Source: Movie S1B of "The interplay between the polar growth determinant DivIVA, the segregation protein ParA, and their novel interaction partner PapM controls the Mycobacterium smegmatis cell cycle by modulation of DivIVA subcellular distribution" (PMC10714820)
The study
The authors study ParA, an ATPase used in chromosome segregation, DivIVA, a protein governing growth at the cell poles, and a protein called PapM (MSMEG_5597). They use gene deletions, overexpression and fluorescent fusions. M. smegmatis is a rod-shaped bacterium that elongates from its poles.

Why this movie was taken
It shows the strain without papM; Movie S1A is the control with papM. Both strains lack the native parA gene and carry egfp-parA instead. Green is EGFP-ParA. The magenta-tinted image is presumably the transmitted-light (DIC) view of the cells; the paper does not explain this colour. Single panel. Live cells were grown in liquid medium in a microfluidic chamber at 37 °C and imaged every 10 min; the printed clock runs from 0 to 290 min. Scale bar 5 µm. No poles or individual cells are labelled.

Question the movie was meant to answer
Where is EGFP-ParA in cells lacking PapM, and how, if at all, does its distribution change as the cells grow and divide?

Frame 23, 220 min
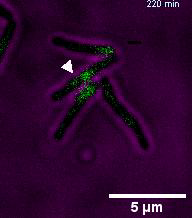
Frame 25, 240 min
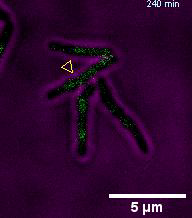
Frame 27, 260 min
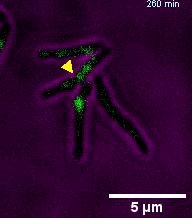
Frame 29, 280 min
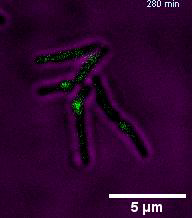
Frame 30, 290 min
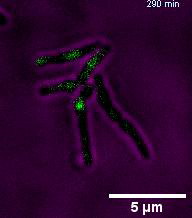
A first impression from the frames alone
Sudden off-centre kink sets off a short ParA-empty end piece, possibly an asymmetric division or minicell. Frames: the cell is nearly straight at 230 min. By 240 min its long outer part has swung sharply and a bend lies about 1 µm from the new pole. From 240 to 290 min the short piece between new pole and bend stays dark. ParA lies almost entirely beyond the bend, as two patches at 240 min and then one intense focus just past the bend at 260-290 min. Established: M. smegmatis daughters separate by abrupt snapping that leaves a hinged V, and segregation defects in mycobacteria can give DNA-free cells. Inference: the kink could be a misplaced septum that snapped. The focus I earlier called displaced (27% of cell length) would then be a normal new-pole-side focus of the larger product, and the short piece could lack DNA. Alternatives: bending under contact with the upper cell, release from the dim sister, or growth of a ParA-free new pole.

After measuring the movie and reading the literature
A sudden off-centre bend leaves a ParA-poor stub
In one of four bending rods followed in a strain of mycobacteria lacking PapM, the cell suddenly bent only one-fifth of the way from one end, just after the chromosome-segregation protein ParA had left that end; this may be a division in the wrong place, but no completed division was seen.

What cannot be decided comes first. This movie has no septum, membrane or DNA marker and stops at 290 min, so separation and DNA content of the end piece are untested. The one available test, a wall gap in transmitted light, is inconclusive: it found the authors' own marked division in only 1 of 4 frames, and similar dips occur in an unkinked sister.

The observation is real, in one cell. The lower-left cell is straight to within 10° until 230 min. By 240 min its outer part has swung by about 35° around a point about 1 µm from the new pole. A bend remains in all later frames, 22° at 250 min and 50° at 290 min, with the body itself straight. Neighbours move no more than about 2 px, so this is not drift.

The ParA account needs correcting. The end piece held 73% of the cell's EGFP-ParA at 210 min and 45% at 220 min, with possible spill from the touching upper cell, then 10% at 230 min and about 5% afterwards. ParA therefore left before the kink. Its peak at 230 min lay 1.10 µm from the pole, near the future bend; it formed two patches at 240 min and one focus at 1.2-1.5 µm from 250 min. The end piece is then about as dim as most of the larger piece, so its darkness does not show a septum.

An off-centre division is the leading reading, at about even odds. Timing fits: the cell is due to divide and its neighbour divides at 260 min. ParA at a coming division site, then beside a new pole, is the normal sequence. Against it, 8 of 8 other measured hinges, here and in the DivIVA movies, split at 0.39-0.47 of length, not 0.17-0.22. Passive bending of a wedged cell is the serious rival; in S2C a soft bend existed before division and later became the division hinge.

No link to papM can be drawn: strongly off-centre hinges number 1 of 6 without papM and 0 of 3 with it.

Fig. S6A reprints these frames and marks only the upper cell; Fig. 4A shows averages. The paper reports 5.6% anucleate cells without papM and misplaced division without ParA. The nearest other paper, PMC6007833, already describes short and anucleate cells with altered ParA and ParA kept by the larger sister. What is left is the timing in a single cell, a possible new case of a known kind.

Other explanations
1) Passive bending: the inner tip is wedged between the upper pair and the sister and the free part swings by flow, growth or release. About 0.35. For: inner piece stays fixed and in contact with the upper cell; a debris bead lies where the tip arrives; angle partly relaxed at 250 min; in S2C a rod was softly bent for a long time before its division. Against: arms straight to 0-6° and bend kept for 50 min. In S2C the soft bend later became the DivIVA-marked hinge, so this rival and division can combine. 
2) Abnormal pole: bulge, branch or ParA-poor new-pole outgrowth. About 0.1. For: bulging/branching reported for the parA papM double mutant; apparent widening past the bend. Against: this strain carries egfp-parA, the end piece does not lengthen (1.01, 0.97, 0.83 µm at 240, 280, 290 min), and width at the bright focus may be colour-compression bleed. 
3) Artefact, drift or a different cell: about 0.05. Against: neighbours do not jump; same cell over successive frames.

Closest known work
Nearest opened: PMC6007833, M. smegmatis ParA-mCherry time-lapse. Same: altered ParA/ParB levels raise short 'minicells' (≤2.25 µm; already 18.4% in its control) and anucleate cells; the larger sister preferentially inherits the ParA peak; division scored by snapping or wall invagination. Different: papM not studied; no single event with ParA leaving an end before an off-centre kink. 
PMC10714820 (opened; source): same frames and strain, general defects, event not described. 
PMC9298525 (opened): anucleate cells in parA mutants and overproducers, still images. 
PMC10482377 (opened): mycobacterial MinD homologues; filaments on overexpression, minicell assay in E. coli; cites the snapping model (Thanky 2007, not opened). 
PMC13277299 (not opened, search entry only): FtsK and asymmetric division. 
Left as new: only the timing in one cell, and only if it is a division.

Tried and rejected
Wall-gap test: failed its positive control. In the upper cell the narrowest point fell at the author-marked hinge in only 1 of 4 frames from 260 to 290 min (280 min), and once before (240 min). Dips of 260-325 nm also occur in 5 of 5 measured frames of the unkinked right sister (two of them near its midcell, which could be its own early constriction). Axis brightness: saturated at 0, useless. Widening at the bend: coincides with the green focus, not used. One S2C hinge discarded (foci mis-matched by 13-15 px); S2B not measured (scale bar not read). 'Always ParA-free end piece' rejected. Hinge points were hand-seeded, not blinded.

